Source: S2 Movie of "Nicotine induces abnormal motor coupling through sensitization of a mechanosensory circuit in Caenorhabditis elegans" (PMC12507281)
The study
The authors expose young adult C. elegans hermaphrodites to nicotine (standard treatment 1 mM for 3 h on bacteria-seeded agar), move them to nicotine-free plates with a thin layer of OP50 bacteria, and record locomotion and the defecation motor program (DMP), a rhythmic set of body-wall and enteric muscle contractions that recurs about every 45 s.

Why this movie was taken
It is the nicotine-exposed wild-type example (label "N2 +nic"), paired with an untreated wild-type movie. One freely crawling worm is seen as a dark body on a white field, in transmitted light; there is no fluorescent marker. The recording is said to cover three consecutive DMP cycles. "1X" in the corner is probably playback speed. A thin circle surrounds or overlaps the worm; its position differs between the first and last frames, and the paper does not explain it (probably an added marker). No clock or scale bar is visible in the two frames seen; the locomotion methods give 10 frames per second, but the timing of this file is not stated.

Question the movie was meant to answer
How does a nicotine-exposed wild-type worm move (direction, speed, pauses), and is there any relation in time between its locomotion and its defecation cycles?

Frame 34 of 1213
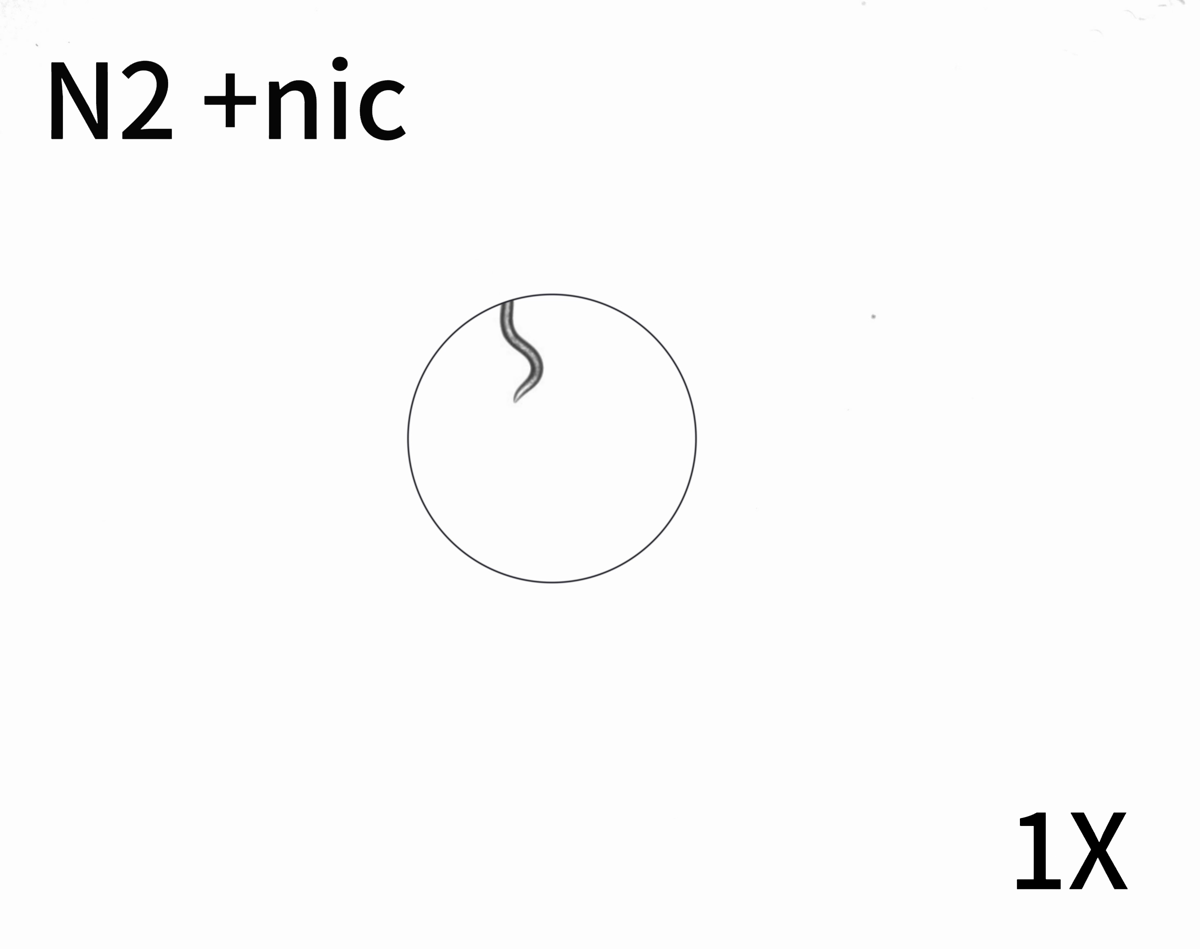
The system is a worm whose body wall muscle serves two rhythms. In crawling, cholinergic motor neurons contract muscle on one side while GABAergic neurons relax the opposite side, sending dorsoventral bends along the body; command interneurons select forward or backward travel. In defecation, a calcium oscillation in the intestine sets the roughly 45 s clock. Each cycle normally begins with a posterior body contraction, followed by an anterior contraction and then expulsion, in which the neurons AVL and DVB drive the enteric muscles. Nicotine acts on acetylcholine receptors in muscle and neurons. Because this worm was moved to nicotine-free food, the movie probes what persists after exposure, and whether crawling changes in step with the gut clock.

The forward circuit is in charge at the start. In the opening frames, which run at ten times speed, the worm travels about 1.8 body lengths on a fairly straight course, with its paler, clearer end always in front. That end is probably the head, where the pharynx carries no dark gut granules. Playback has now dropped to real time, and the circle shows the worm at twice its size, cutting off its tail. The body wall muscle holds smooth, alternating bends, which argues against the rigid hypercontraction that strong nicotinic agonists can cause.

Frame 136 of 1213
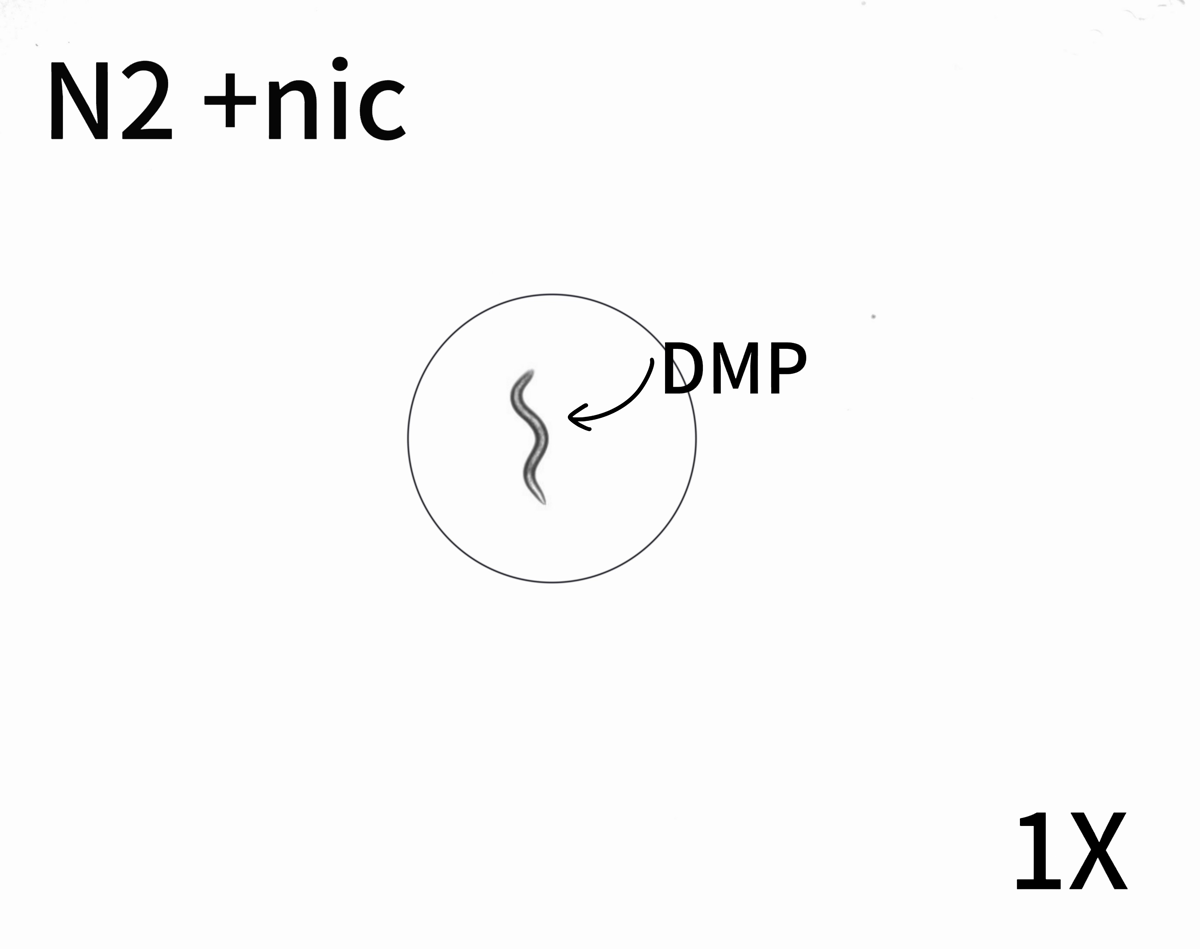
The gut clock has reached a defecation cycle while the worm is still crawling forward: the authors mark a DMP here. Since the earlier frame the animal has advanced roughly two-thirds of a body length with its pale end, probably the head, leading. The advance was continuous, at roughly 0.15-0.3 body lengths per second if the file plays at 30 frames per second, with no pause or reversal. The body wall muscle keeps smooth alternating bends, so the circuit that alternates opposing muscles is still working after nicotine, and forward drive (AVB and the B-type motor neurons, from other work) has held right up to the mark.

Under the mark, a calcium rise in the posterior intestine has probably triggered the posterior contraction, with the anterior contraction and AVL/DVB-driven expulsion to follow. The body is only beginning to shorten, so at this frame the timing rests mainly on the authors' label.

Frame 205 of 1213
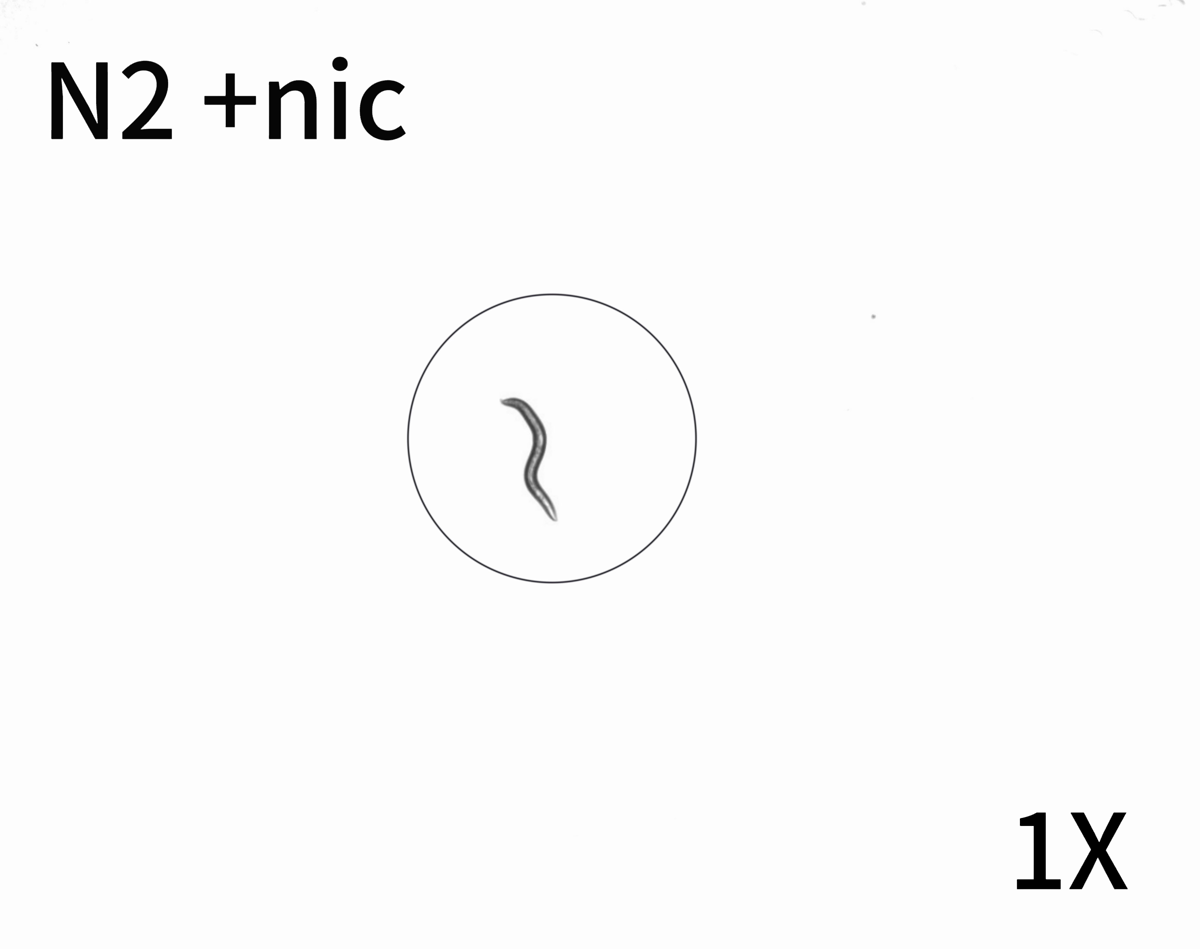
The defecation contraction has shortened the worm, and forward crawling has given way to backing. Over about 1.5 s after the mark (at 30 frames per second) the body loses roughly 9% of its length, and the dark tail end is drawn in and looks blunter, as expected for the posterior body contraction that intestinal calcium triggers. Forward travel slows as the body shortens, stops near frame 185, about 1.7 s after the mark, and then reverses. By now the worm has begun to lengthen again and has backed about a tenth of a body length, so its small net gain, about an eighth of a length, hides an advance followed by a retreat.

The tail has hooked to one side and now leads. In untreated worms, other work finds that backing becomes more likely between the posterior and anterior contractions, in about half of cycles, and that the intestinal calcium wave instructs it (PMC4657007). This switch fits that timing, though a separate anterior contraction and the expulsion are not visible.

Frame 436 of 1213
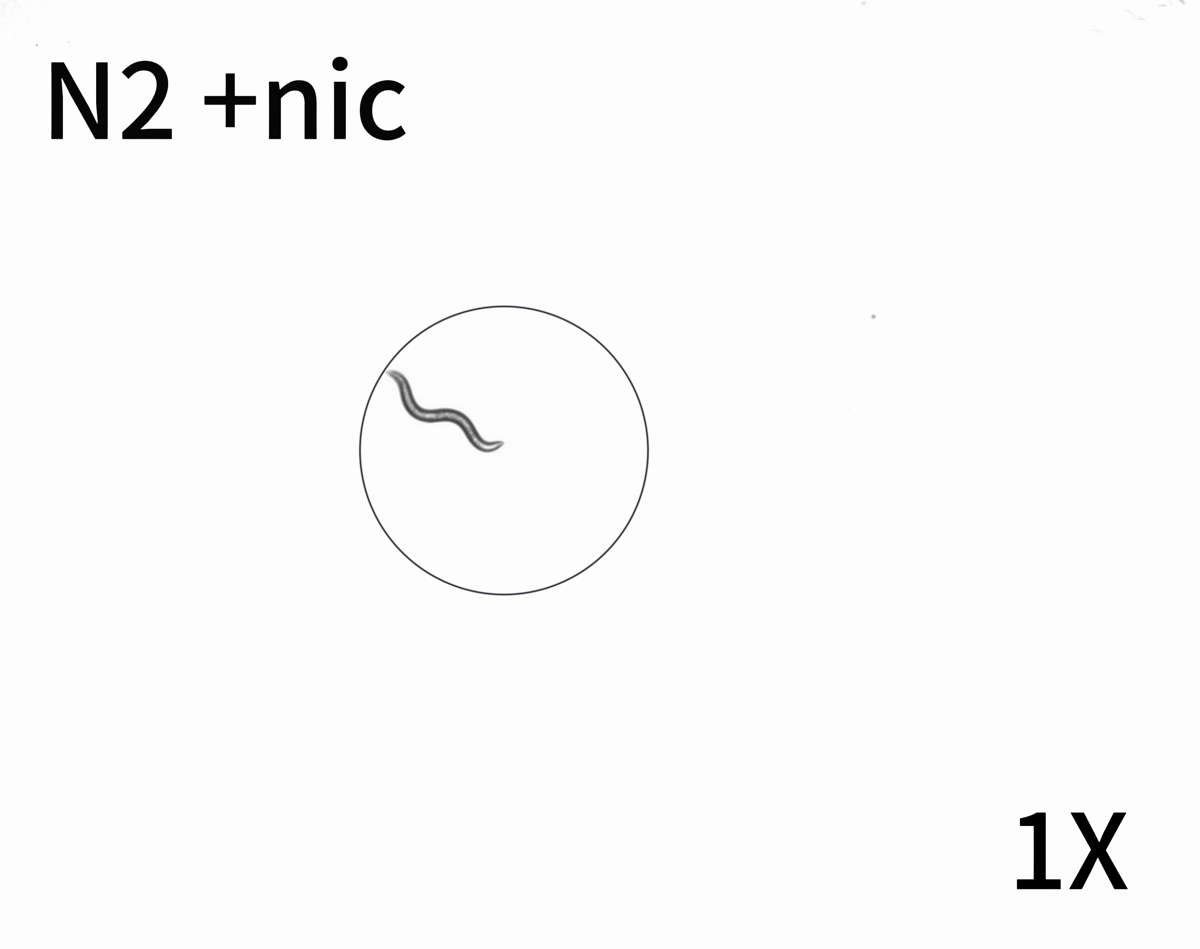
The worm has made one long reversal, turned sharply and gone back to forward crawling. It backed tail first from just after the first DMP until about frame 395, covering nearly two body lengths net. Much of this interval plays at ten times speed, so the reversal lasted about 26 s if the file plays at 30 frames per second. That is far longer than the brief backing usually tied to a defecation cycle. Body wall muscle bent deeply throughout, with the tail strongly hooked, so this is active backward travel. In other work such backing is driven by AVA-type command interneurons and A-type motor neurons; whether they act here is not shown.

The reversal ended in an omega-like turn: the body closed into a loop, the pale head slid across the tail region, and the worm left head first. It has since moved about a body length forward, with the head still leading now. Counting the speeded stretch, about 41 s have passed since the first DMP, so the next cycle is nearly due. The reversal filled the early and middle part of the cycle, and forward drive recovered before its end.

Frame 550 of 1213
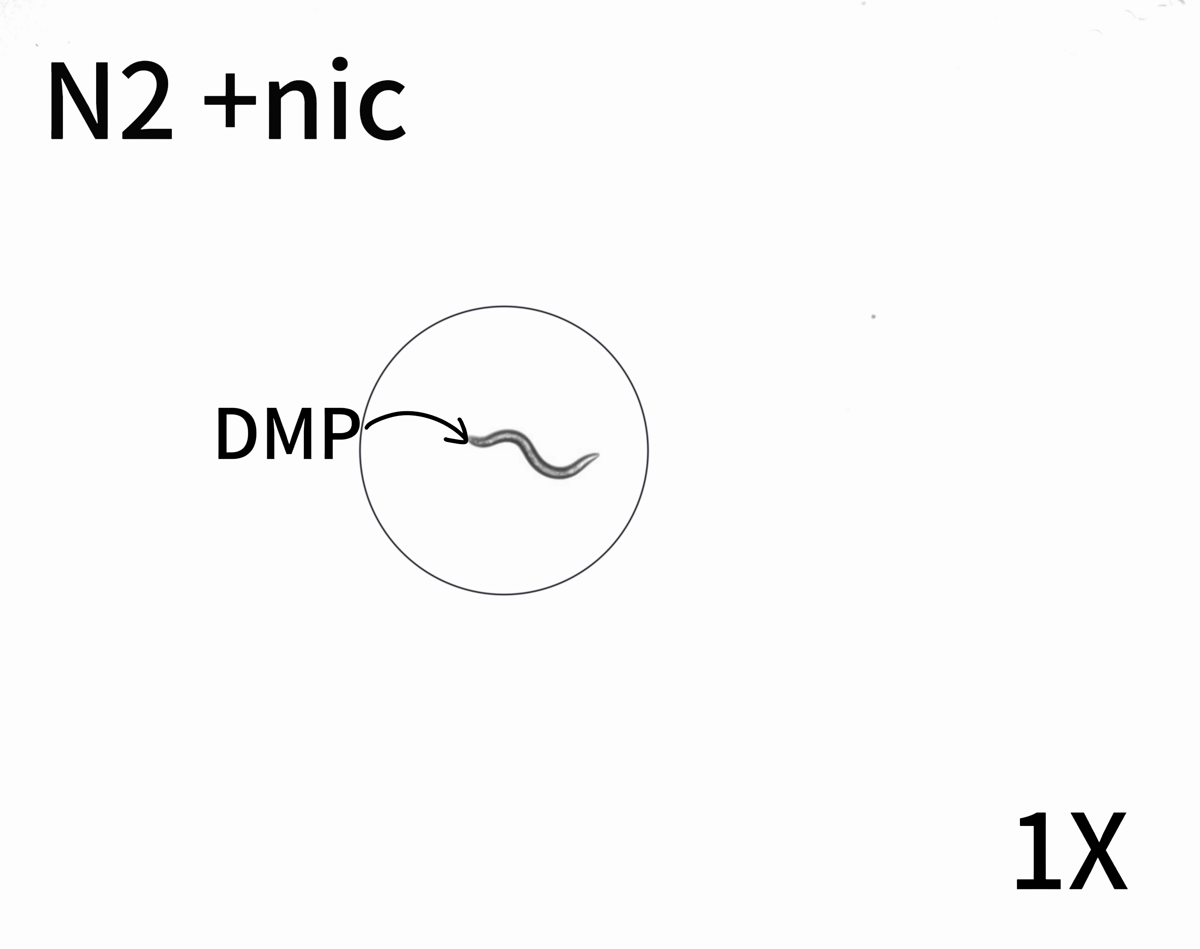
The gut clock has come round again: a second DMP is marked about 44 s after the first, counting the speeded stretch and assuming playback at 30 frames per second. That is very close to the normal 45 s cycle, so the intestinal calcium rhythm is probably near normal after nicotine.

The worm has kept the forward course it took after its turn, gaining about two-thirds of a body length with its pale head leading. Its speed stayed near 0.2 body lengths per second, without pause or reversal. Forward command (AVB and the B-type motor neurons, from other work) has therefore held up to this mark, as it did before the first. The arrow points at the trailing, darker end, the tail, where the posterior contraction begins and expulsion occurs. Body wall muscle now holds fewer, broader bends, and the body is only starting to shorten, so crawling drive continues into this cycle.

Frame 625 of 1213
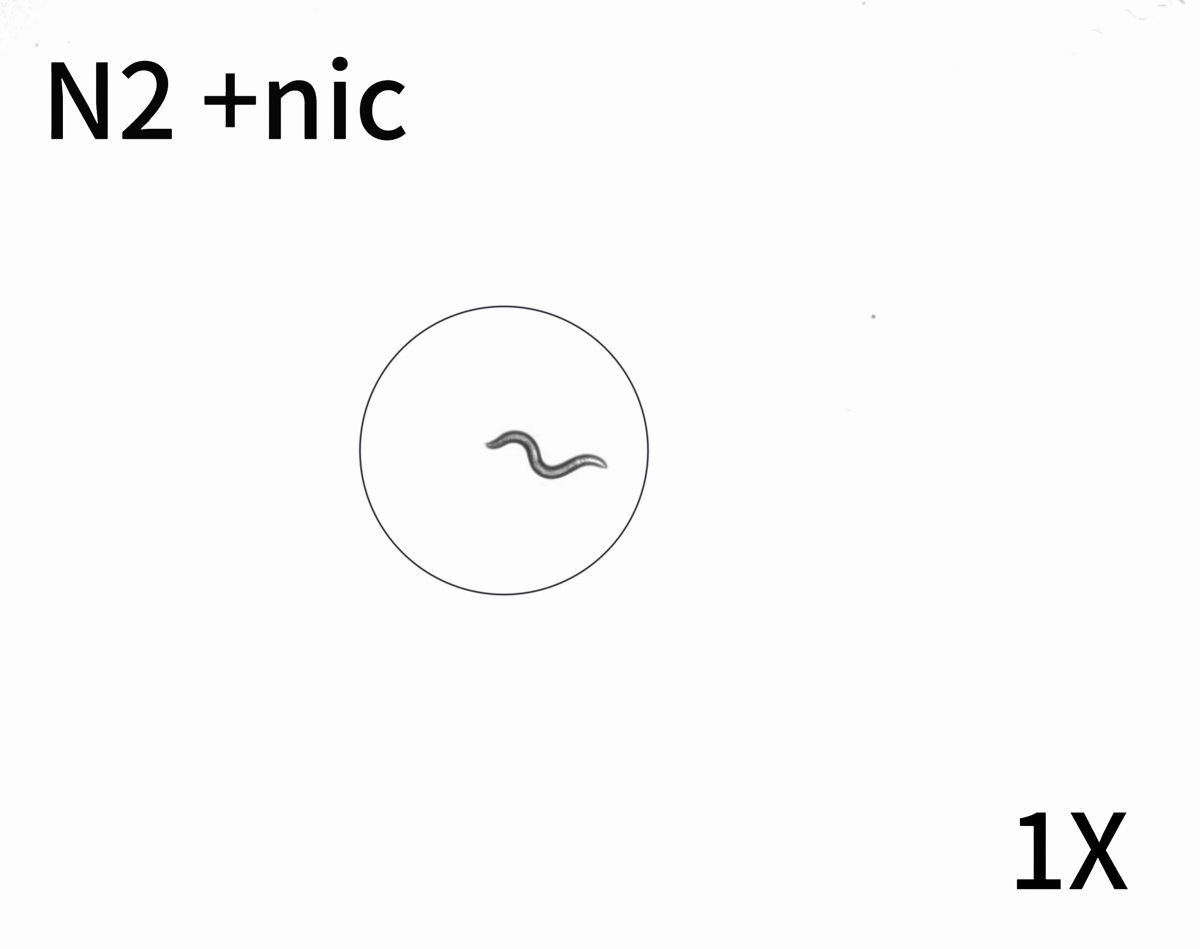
The second DMP has repeated the sequence of the first: the body contracts, forward crawling stops, and the worm starts to back up. The body shortens by about 11%, reaching its minimum near frame 595, about 1.5 s after the mark, while the dark tail end looks blunt and drawn in, consistent with the posterior contraction. Forward travel fades during the shortening, ceases near frame 600 and reverses. The worm has since backed about a tenth of a body length and regained part of its length, so the near-zero net change conceals an advance and a retreat.

Two cycles with the same order and delay strengthen the link between the gut clock and travel direction. In other work the intestinal calcium wave instructs backing at this phase (PMC4657007), so an intestinal signal to the locomotor circuit is a reasonable guess here. Body wall muscle still alternates, and the mid-body bends have tightened as the body shortened. Expulsion is not visible.

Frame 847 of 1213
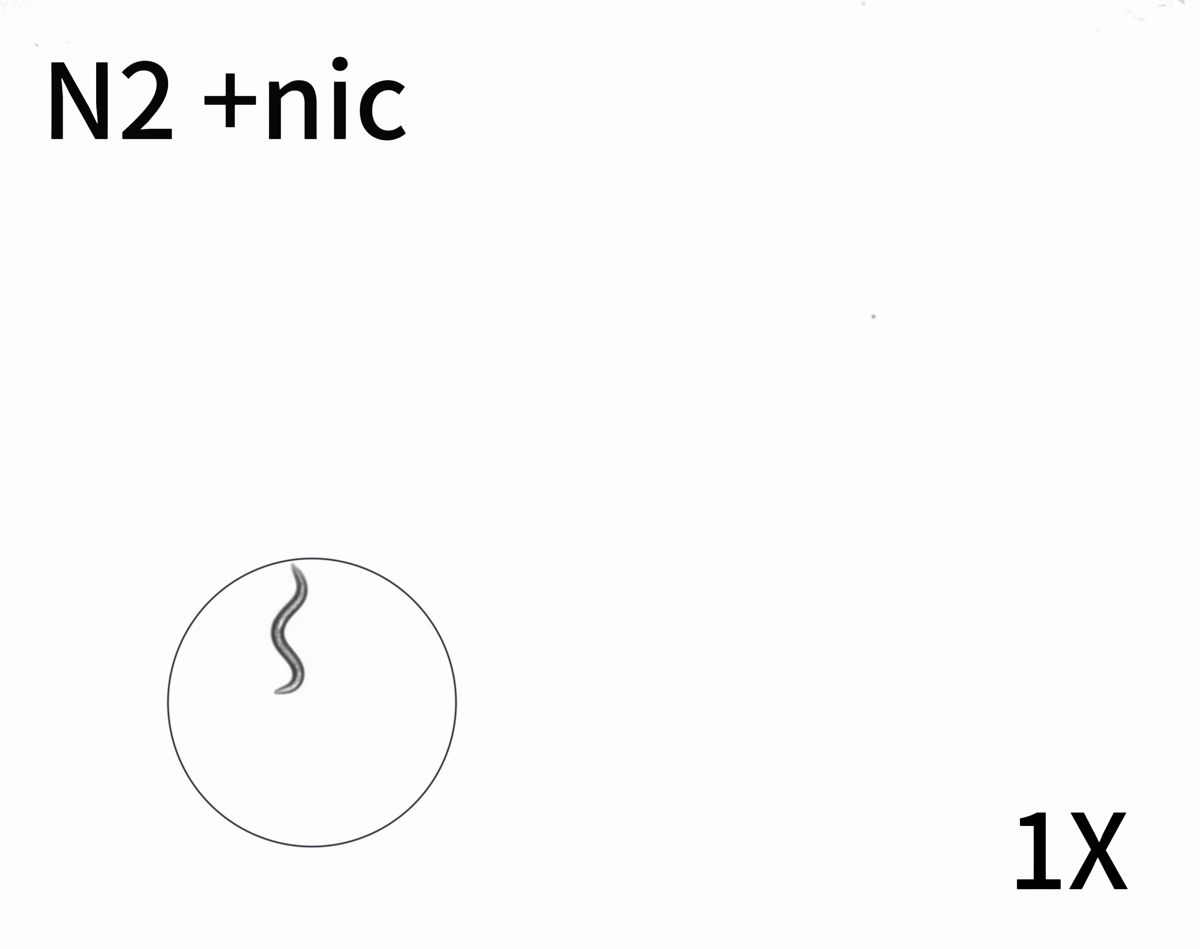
The worm has again backed for a long time, swung its head through a sharp turn, and set off on a long forward run. Backing continued tail first, with a deep tail hook, until about frame 772. Because the later part plays at ten times speed, the whole reversal lasted roughly 18 s at 30 frames per second. The pale head then swept round in a deep bend, and the worm crawled forward head first on a new heading, its body axis ending about a right angle from where it began. Its centre now lies nearly four body lengths from its last position, most of it gained in the forward run.

This is the same order as in the first cycle: DMP, sustained backing, sharp turn, forward run. Reversal followed by a turn is the worm's usual way of reorienting, so the contraction may be starting a full change of course here. The strong, alternating bends in both directions show that body wall muscle and its motor neurons are not paralysed after nicotine. About 45 s have passed since the second mark, so another cycle is due.

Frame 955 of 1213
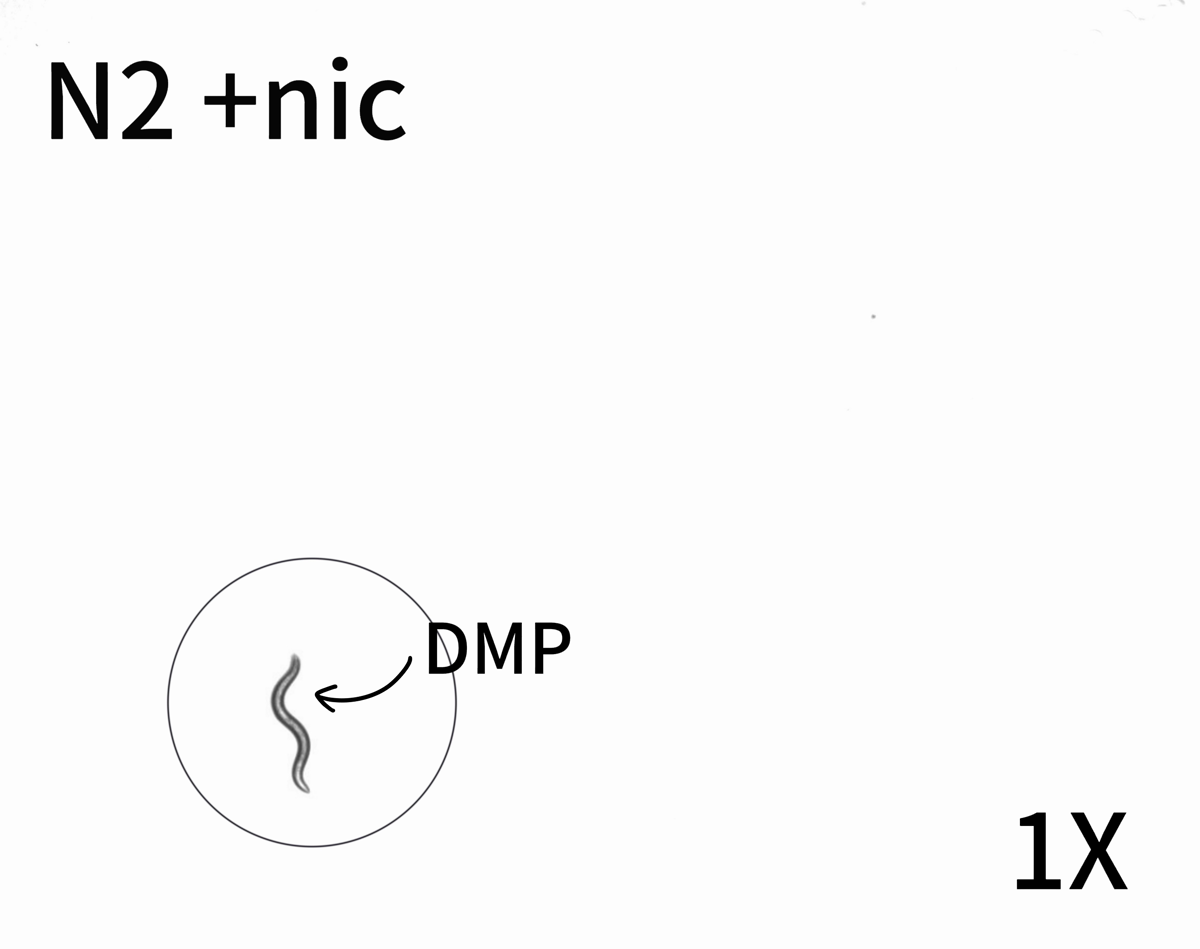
The gut clock has reached its third marked DMP, about 49 s after the second, against about 44 s for the previous cycle, counting the speeded stretches and assuming playback at 30 frames per second. Both lie near the normal 45 s, so the intestinal calcium rhythm probably keeps running at about its usual pace after nicotine.

The crawling circuit has meanwhile carried the worm about two-thirds of a body length, with the pale head leading and no pause or reversal. The bend that the head made in the previous frame now lies at mid-body in almost the same place, and the trailing end occupies the next bend behind it. The body has slid along a track its head laid down, as expected if AVB and B-type motor neurons were driving forward travel.

All three marks have now been preceded by steady forward crawling. If the coupling holds, the body should now shorten and forward travel should fail. At this frame shortening has barely begun.

